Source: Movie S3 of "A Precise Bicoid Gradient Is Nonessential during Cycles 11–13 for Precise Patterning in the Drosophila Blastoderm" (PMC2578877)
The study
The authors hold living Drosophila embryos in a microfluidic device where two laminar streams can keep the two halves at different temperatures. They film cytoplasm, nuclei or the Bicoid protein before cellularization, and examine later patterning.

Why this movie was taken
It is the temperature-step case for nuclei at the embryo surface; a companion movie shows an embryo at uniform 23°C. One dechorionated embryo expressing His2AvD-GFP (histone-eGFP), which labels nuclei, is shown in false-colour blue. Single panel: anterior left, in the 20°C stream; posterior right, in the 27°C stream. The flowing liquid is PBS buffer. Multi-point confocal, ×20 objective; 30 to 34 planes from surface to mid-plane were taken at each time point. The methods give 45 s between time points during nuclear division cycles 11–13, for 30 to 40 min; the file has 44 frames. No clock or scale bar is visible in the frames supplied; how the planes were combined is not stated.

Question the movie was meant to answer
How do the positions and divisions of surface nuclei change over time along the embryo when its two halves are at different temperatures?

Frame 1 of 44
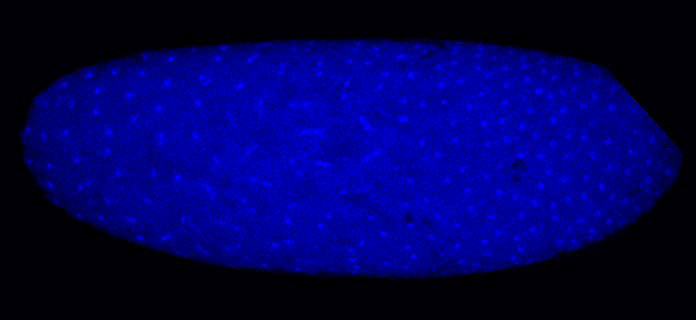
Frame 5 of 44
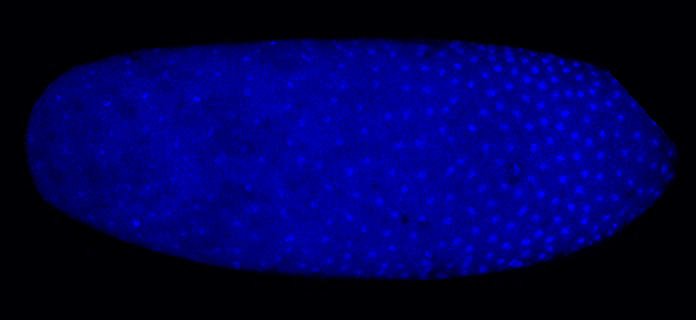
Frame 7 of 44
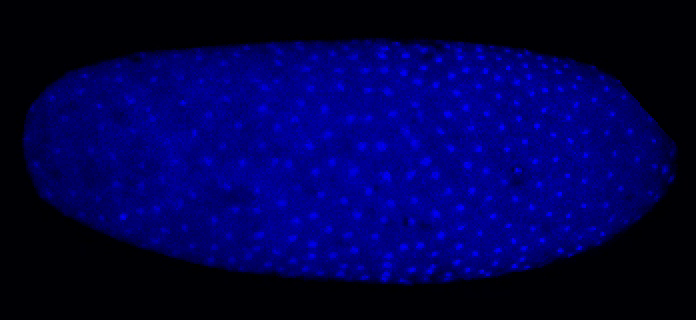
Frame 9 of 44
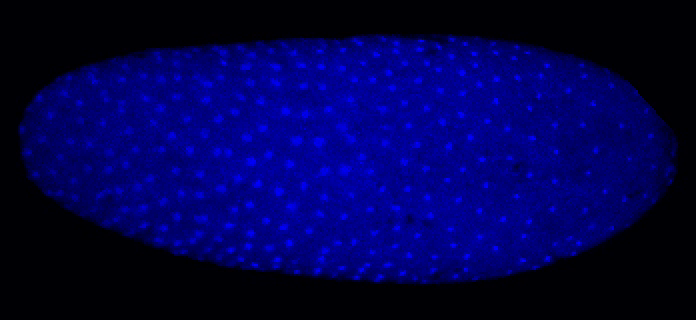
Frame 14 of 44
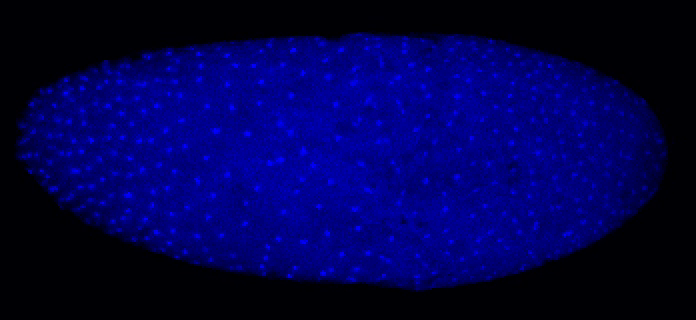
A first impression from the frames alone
The phase lag grows toward antiphase despite a shared cytoplasm. Anterior separation follows posterior division by about 2 min at the start (inferred), about 7-8 min in the next round (frames 11 to 20-22) and 10 min or more in the last (29-30 to 43-44, with the anterior pole undivided). By frames 22-32 one half is in interphase while the other is mostly condensed or dividing. Cdk1 waves normally keep syncytial nuclei nearly synchronous. Inference: coupling across half an embryo is too weak to overcome a 7°C rate difference. Later cycles are naturally longer, so part of the growth is expected.

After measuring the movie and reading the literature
Cool embryo half divides ever later
In the one fly embryo timed here, warm at one end and cool at the other, nuclei at the cool end divided later than those at the warm end by more minutes in the later round, but no faster than the normal lengthening of the cycles could explain, and the paper's own supplement already plots the lag.

Limits first: one embryo, one round scored from pole to pole, no uniform 20 or 27°C controls, no internal temperature, no tracked nuclei, and no calls left to open Figure S2 (same embryo, later).

Fly syncytial nuclei share one cytoplasm and normally divide within a couple of minutes of each other. The first reader claimed that in this half-warm, half-cool embryo the delay grows each round towards antiphase.

I timed anaphase from the fall in histone signal per spot. In round two the front starts at the warm pole at frame 10.5 and reaches the cool pole at 20.5-22.5, depending on the version of the measure: 7.5-9 minutes. In round three it starts at 29.5, passes mid-embryo at 34-36, and has not divided the anterior fifth by frame 44, where single condensed dots remain: at least 11 minutes. Interphase peaks give 6 then 10 minutes. The initial '2 minutes' cannot be measured, because the posterior divided before filming.

At uniform 23°C (one embryo) poles lead the middle by 1, 2 and 3 frames at most, without anterior-posterior bias.

Other step movies agree only partly. One of two repeats warm-first order: the Bicoid embryo, in its anterior third, with loss lags of 5 then 8 frames but re-entry lags that do not grow. In Movie S4 the cool half divides from its anterior pole toward the middle, the reverse order, at a later stage.

So the lag in minutes grew in this embryo. Antiphase is not shown as a trend: the lag is already 0.53-0.63 cycle in round two, and normal cycles lengthen about 1.5-fold. Natural wavefronts also slow by about 0.71 per cycle. A constant fraction of the cycle, the reader's own refuter, is not excluded.

The halves are not held in step; that is seen. 'Coupling too weak' is untested. The period ratio is 1.3, whereas published activation energies imply about twofold for independent halves. Partial entrainment, transport, or a blunted internal temperature profile could each explain it.

The paper already plots the lag. Figure S3 agrees with my timings except at the end, where it marks cool-pole division near frame 41. On its scoring the lag levels off at about 9 minutes. A later paper from the laboratory also calls the halves asynchronous.

Verdict: the lag is real in this embryo, expected and largely already plotted. What remains is the modest period ratio and a disagreement over one anterior division.

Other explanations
Likelihoods overlap.
(1) Lag is a constant fraction of a cycle, growing only because cycles lengthen. For: growth near 1.5x; 0.53-0.63 cycle in round 2 and an estimated 0.53 or more in round 3. Against: round 3 is a lower bound. 0.5; this is the reader's own refuter and is not excluded.
(2) Uncoupled drift at a true 20 and 27°C. Against: period ratio 1.3, not about 2. 0.1.
(3) Blunted internal temperature profile. For: the front is a smooth ramp without a jump at 50% egg length. Untested. 0.4.
(4) Advection of nuclei and cytoplasm shifts apparent timing. For: up to 40% egg length movement. Against: undivided nuclei fill the anterior at the end. Not tracked. 0.15.
(5) The lag levels off, as Figure S3 scores it. For: the authors saw the original stacks. Against: no fall in signal per spot and no pairs at the anterior pole through frame 44. 0.2.
(6) Anterior stall or photodamage. Against: normal condensation; the text says this embryo gastrulated. 0.05.
(7) Display or imaging artefact. Against: checks. 0.02.

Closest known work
Nearest: PMC2578877 (source, opened): same embryo, lag plotted in Figure S3. Left as new: only my numeric timing, the 1.3 period ratio and the disagreement over the last anterior division.

PMC2761733 (opened, passages): same laboratory and step; divisions asynchronous between halves, warm nuclei faster; no round-by-round lag in the passages read.

PMC3813724 (opened, passages): wavefronts in uniform embryos slow by about x0.71 each cycle, so delays grow about 1.4x; no temperature step.

PMC12394406 (opened, passages): temperature scaling of early cycles, fly cycle 11 84 kJ/mol; gradient work uses separate Xenopus droplets.

PMC7314552, PMC7755385 (not opened, abstracts only): faster regions act as pacemakers of mitotic waves in frog extract.

PMC8106975: tried in a check, not available. Deneke 2016 and Vergassola 2018: seen only as references.

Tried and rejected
A low spot threshold let noise peaks dominate posterior frames 8-11; raised in checks. Spot density was rejected as a division marker in the main movie because nuclei stream along the axis. Median background is dominated by illumination and bleaching. Checks returned nothing and are not used. S6 re-entry lags gave no growth, which counts against. My first filing counted direction as 2 of 2 step movies; S4 does not repeat it, so it is 1 of 2 others. Searches found no round-by-round lag analysis in the open collection. No calls remained for further tests.

